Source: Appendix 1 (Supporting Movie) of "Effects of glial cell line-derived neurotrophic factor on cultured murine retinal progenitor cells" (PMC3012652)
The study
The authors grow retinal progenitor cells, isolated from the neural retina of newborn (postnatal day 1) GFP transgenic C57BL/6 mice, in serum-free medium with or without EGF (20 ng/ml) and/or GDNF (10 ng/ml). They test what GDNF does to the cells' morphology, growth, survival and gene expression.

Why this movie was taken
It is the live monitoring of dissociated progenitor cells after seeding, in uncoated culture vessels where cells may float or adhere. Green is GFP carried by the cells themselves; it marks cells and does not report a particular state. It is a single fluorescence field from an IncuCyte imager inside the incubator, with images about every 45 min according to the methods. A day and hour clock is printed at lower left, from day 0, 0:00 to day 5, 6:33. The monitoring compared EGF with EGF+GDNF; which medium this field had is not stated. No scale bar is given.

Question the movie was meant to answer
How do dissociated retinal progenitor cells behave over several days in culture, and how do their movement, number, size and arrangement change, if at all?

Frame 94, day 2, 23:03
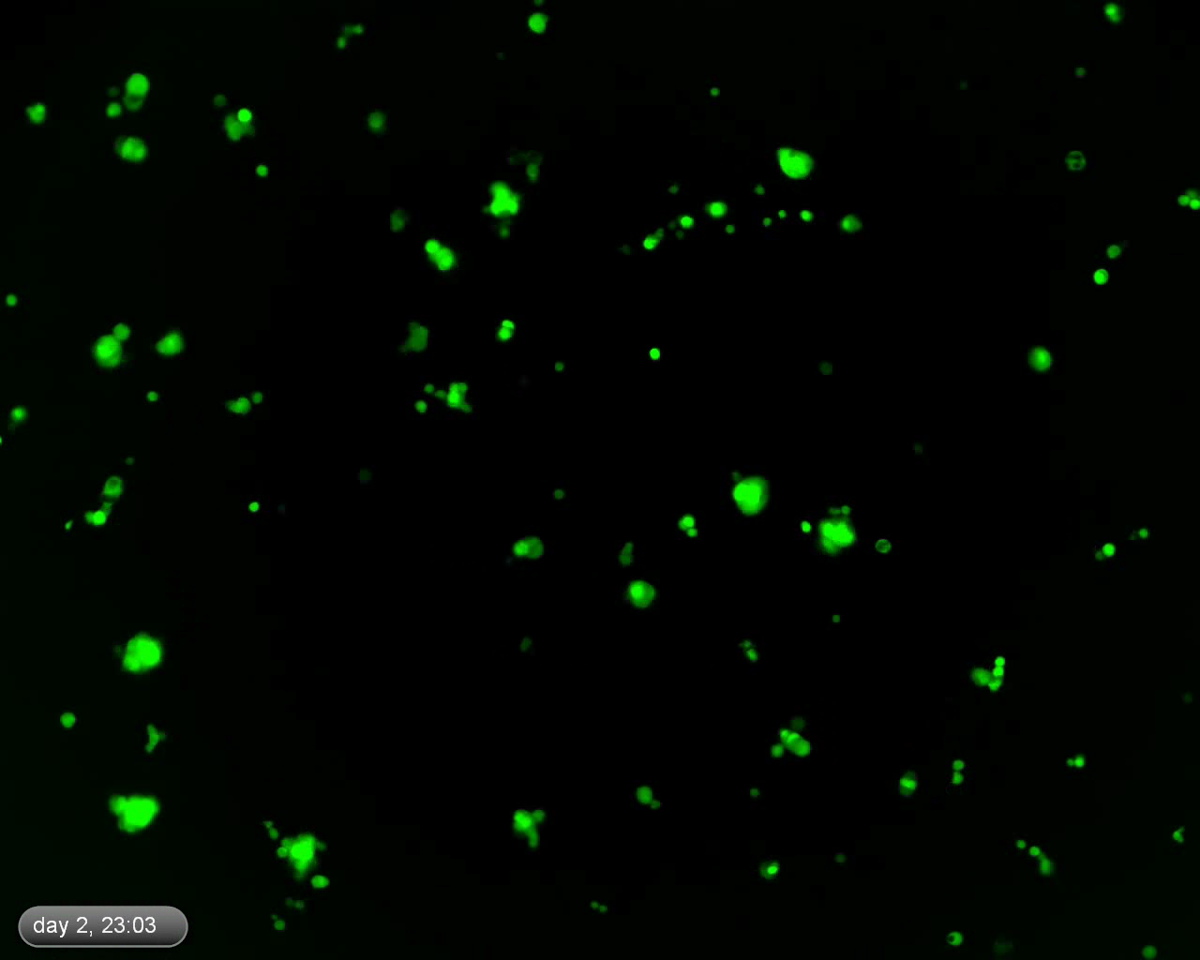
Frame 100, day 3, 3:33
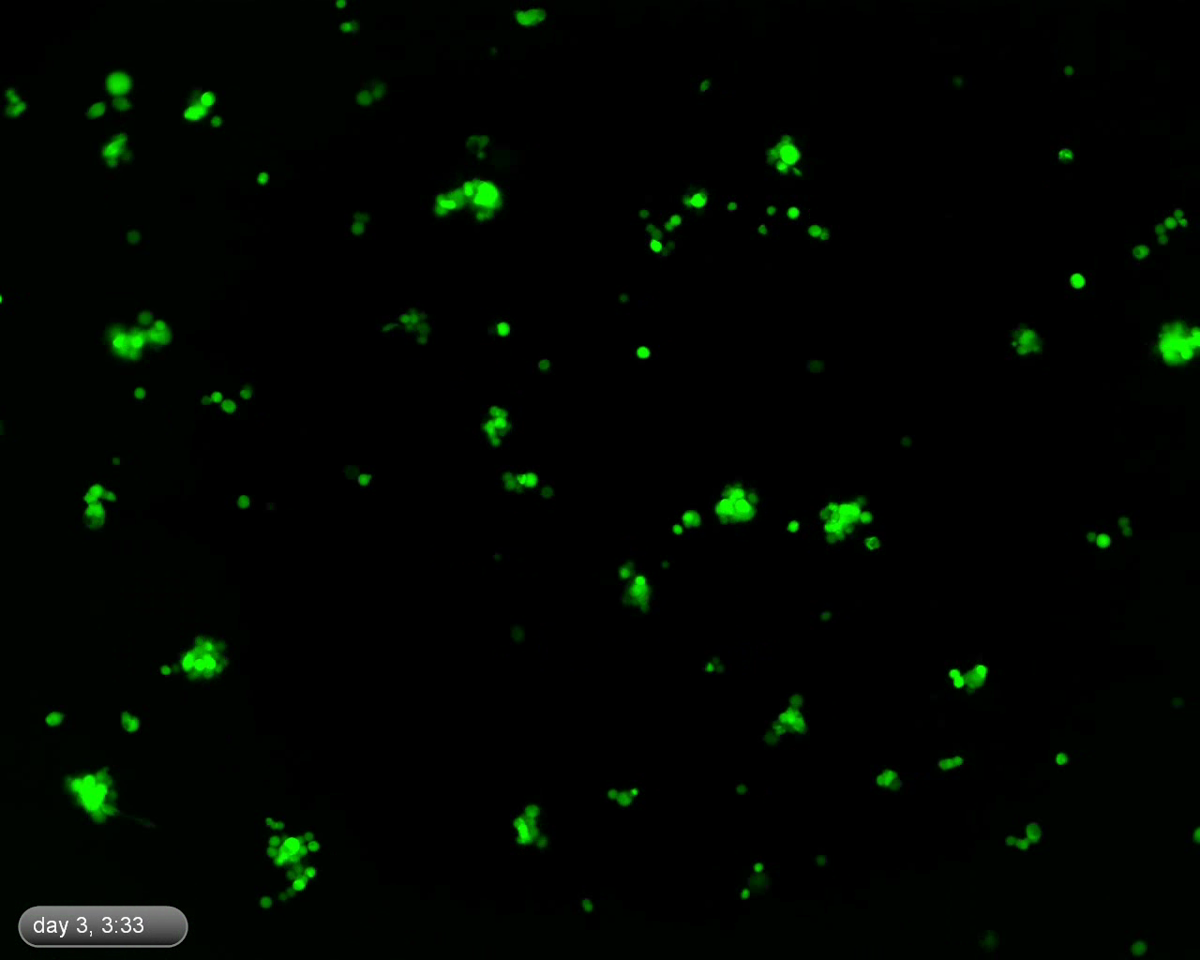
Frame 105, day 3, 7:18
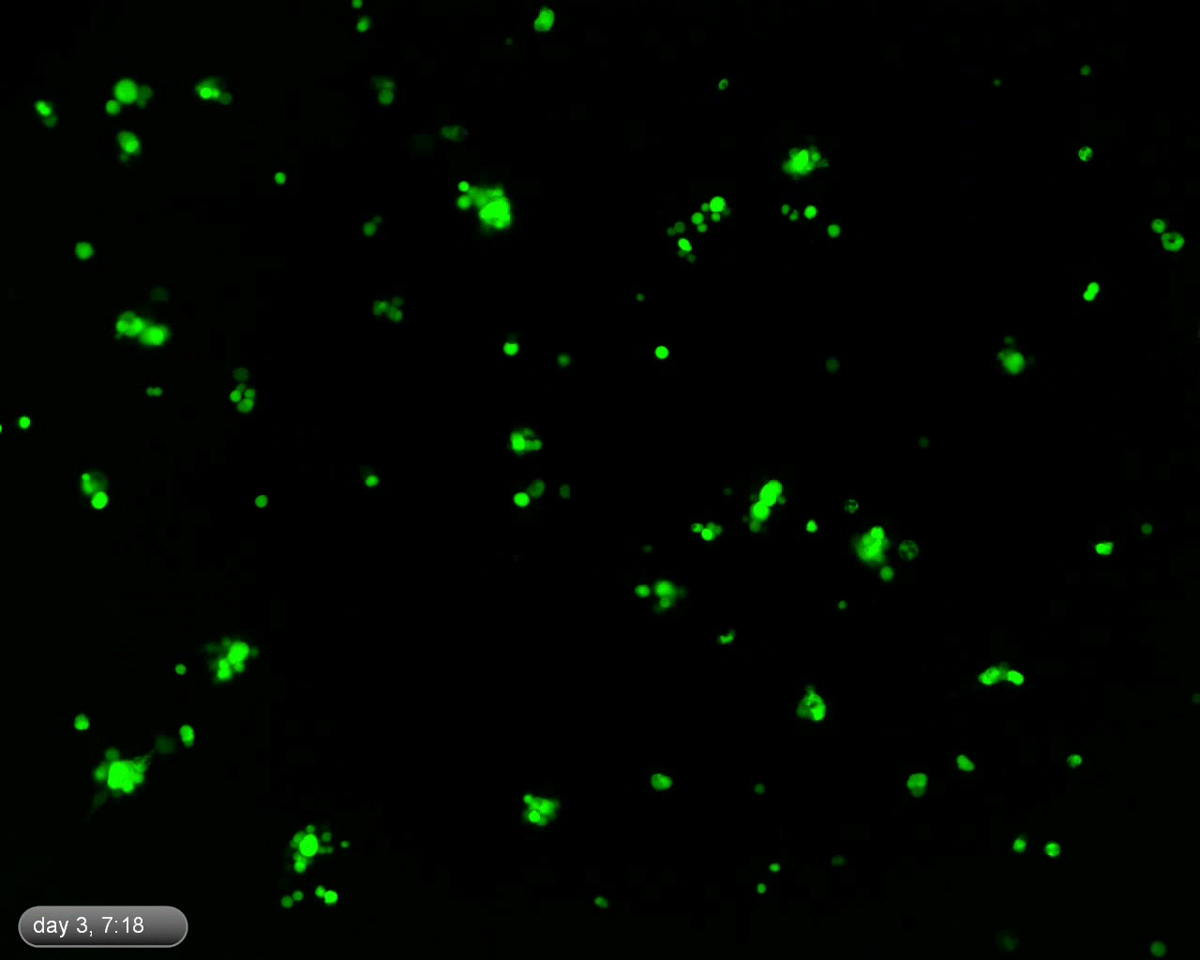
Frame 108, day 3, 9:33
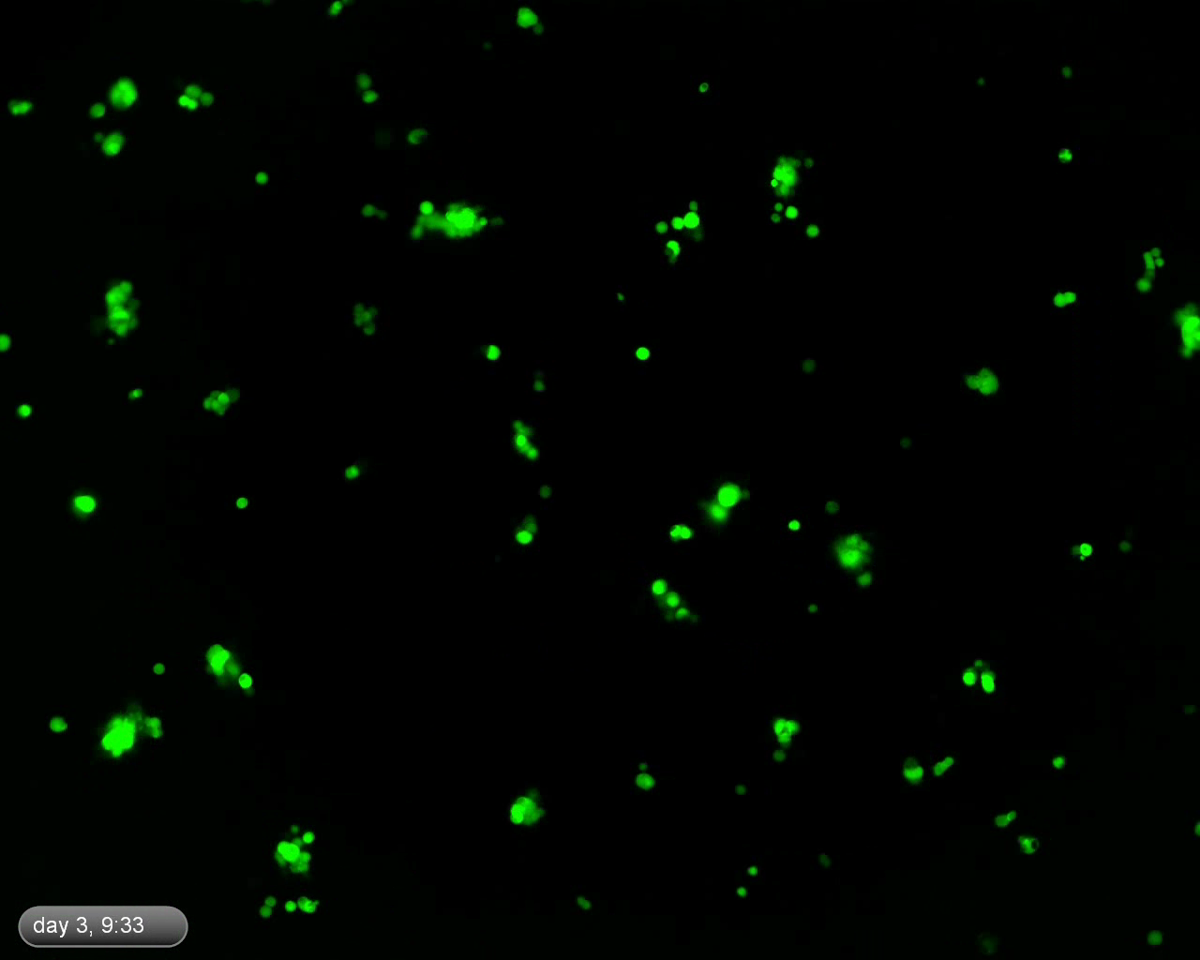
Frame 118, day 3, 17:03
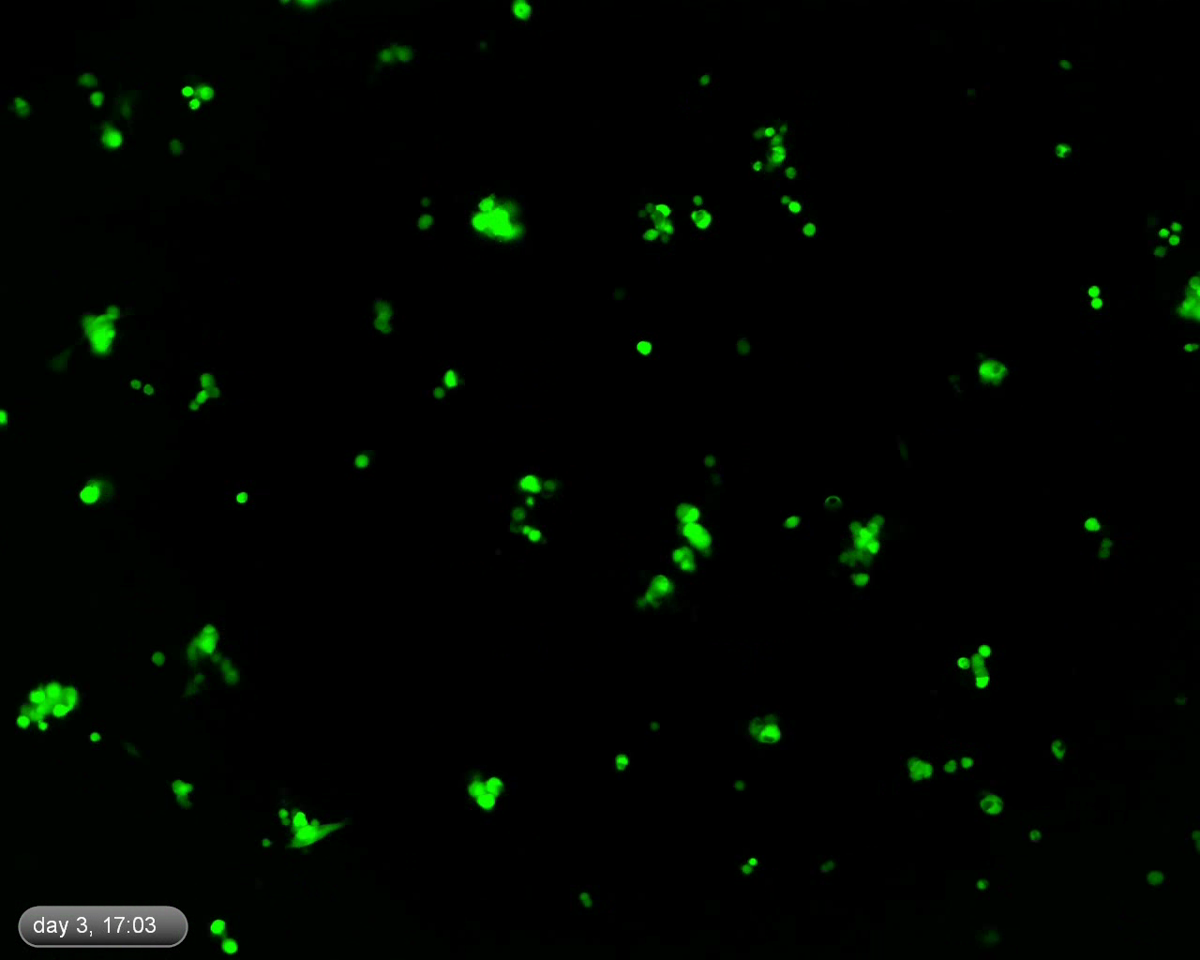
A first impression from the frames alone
Several distant masses loosen together within hours of the imaging pause, and spindle cells follow. Seen: masses that were smooth and dense at day 2, 18:45 opened into grape-like clusters by about day 3, 1:18 to 2:03, at sites too far apart to touch. Some tightened again by 7:18, but the left and lower-left masses stayed lumpier than at frames 85 to 90. Long processes and dim spindle cells then became more frequent around them. Inference: near-synchronous opening suggests a shared trigger such as a medium change, cooling, fresh growth factor or mechanical disturbance when the vessel was handled, and not independent local events. The notes treat the openings as separate reversible compactions. Earlier loosening of one mass at 16:30 and 20:15 on day 2 shows that local openings also occur. A focus change is the main rival.

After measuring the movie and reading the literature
Many retinal cell clumps loosen after imaging pause
After a two-hour break in filming, when the dish was probably handled, 8 of 16 tracked clumps of retinal progenitor cells in this one field became clearly looser over the following hours and none became clearly tighter, but a second break did not repeat this and the cause was not tested.

The cause proposed for this event cannot be tested here: there is one field, no control movie, and the one internal repeat, a second imaging pause, did not show the effect (1 of 10 masses opened).

The loosening itself is real. Retinal progenitor cells gathered into smooth, dense masses during day 2. Imaging stopped from 21:00 to 23:03 (frames 93-94). Of 16 masses that could be compared across that gap, 8 opened clearly, none closed, and 14 became less round to some degree; at other times about 13% open in the same test. A stricter threshold gives 5 of 12, with one other moment (frame 114) reaching a similar fraction, so the count alone is not unique to the pause. The population average is clearer: circularity was flat at 0.77 for 23 frames, fell to 0.655 by frames 96-99 and to 0.58-0.59 on day 4, the largest step in the second half of the movie. By eye, smooth balls became grape-like clusters.

Parts of the first description fail. The right-of-centre mass was lumpy before the pause and a different, smooth mass arrived beside it. The right-edge group was also already lumpy. Openings were spread over hours, and one mass later tightened. Spindle cells existed before the pause and increased only much later; the paper reports processes from day 3.

Focus is an unlikely explanation: single cells stayed equally sharp, and blurring later frames did not restore the earlier shape.

During the pause the field shifted, background rose and then decayed, and small objects increased. These marks recur at the second pause about 42 hours later, and the laboratory changed standard media every two days. Handling is therefore very likely, a medium change probable, and neither is recorded. Most tracked masses were still compact just after the pause, which fits a slower cellular response better than shear. EGF raises random movement in these cells (PMC3871684), but its role here is inference. An age-dependent change beginning near the pause remains a strong rival, and the negative second pause counts for it, although masses were already loose by then.

The paper does not report this; its stills skip the compact stage. The nearest published statement is that moved neurospheres tend to fuse (PMC3367915). What may be new is the opposite, loosening, in 8 of 16 masses in one field. Sham-handled and growth-factor-free refeeding controls would decide it.

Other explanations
1. Focus change. For: single plane, automatic focus. Against: round single cells keep edge sharpness 0.203 before, 0.206 after; blurring post-pause frames (sigma 2.5 px) gives circularity 0.715, still below the sharp pre-pause 0.766, while halving single-cell sharpness. At threshold 150 single-cell sharpness did fall slightly (0.140 to 0.126). Likelihood 0.05.

2. Exposure, display or threshold. Against: four thresholds agree; single-cell intensity 189 before, 180-197 after. Likelihood 0.03.

3. Coincident age-dependent change (attachment and migration at day 3). For: paper reports processes from day 3; drift continues to day 4; some masses opened earlier; second pause negative; further opening near frames 114-116. Against: flat for 23 frames, then an abrupt drop. Likelihood 0.37, the strongest rival.

4. New or scattered cells changing the population. For: small objects and a new mass at frame 94. Against: the 16 compared masses were followed across the pause individually, although nearest-neighbour tracking can mislink and contacts can roughen outlines. A partial contributor.

5. Shear alone. Against: most tracked masses were still compact at 94-95 and opened later. Likelihood as the sole cause 0.1 (a sub-case of handling).

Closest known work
Nearest: PMC3367915 (passages opened): neurospheres are motile, aggregate, and frequently fuse when moved during observation (citing earlier work). Same: handling alters sphere cultures. Left as new: loosening rather than fusion, counted as 8 of 16 masses in one field.

PMC3871684 (passages opened): EGF gradients raise random movement of GFP+ retinal progenitors, including at 20 ng/ml. Differs: single cells in microchannels, no aggregates, no refeeding; it makes an EGF effect plausible only.

PMC10690954 (passages opened): pancreatic cancer spheres spread after transfer to adhesive plates. Differs: cell type, deliberate plate change, radial spreading.

PMC3012652 (source, opened): same movie, reports aggregation only.

Eight searches found no report of aggregates loosening after a medium change or imaging pause.

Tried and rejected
- Median shape over 700 px: the step is there but noisy.
- Event counting by state change: threshold-dependent (7 of 53 compact mass-frames at 70, 3 of 31 at 110), replaced by the per-mass before/after count.
- Tracking isolated cells across the pause kept only 5, one with median sharpness dropping; unusable. Replaced by population sharpness plus blur test.
- Peaks per area were uninformative because masses are saturated.
- First spindle count failed on a software attribute; rerun; it misses faint spindles, so it is a trend only.
- A causal link from pause to spindles: rejected.
- Simultaneous opening: rejected; openings spread over hours.

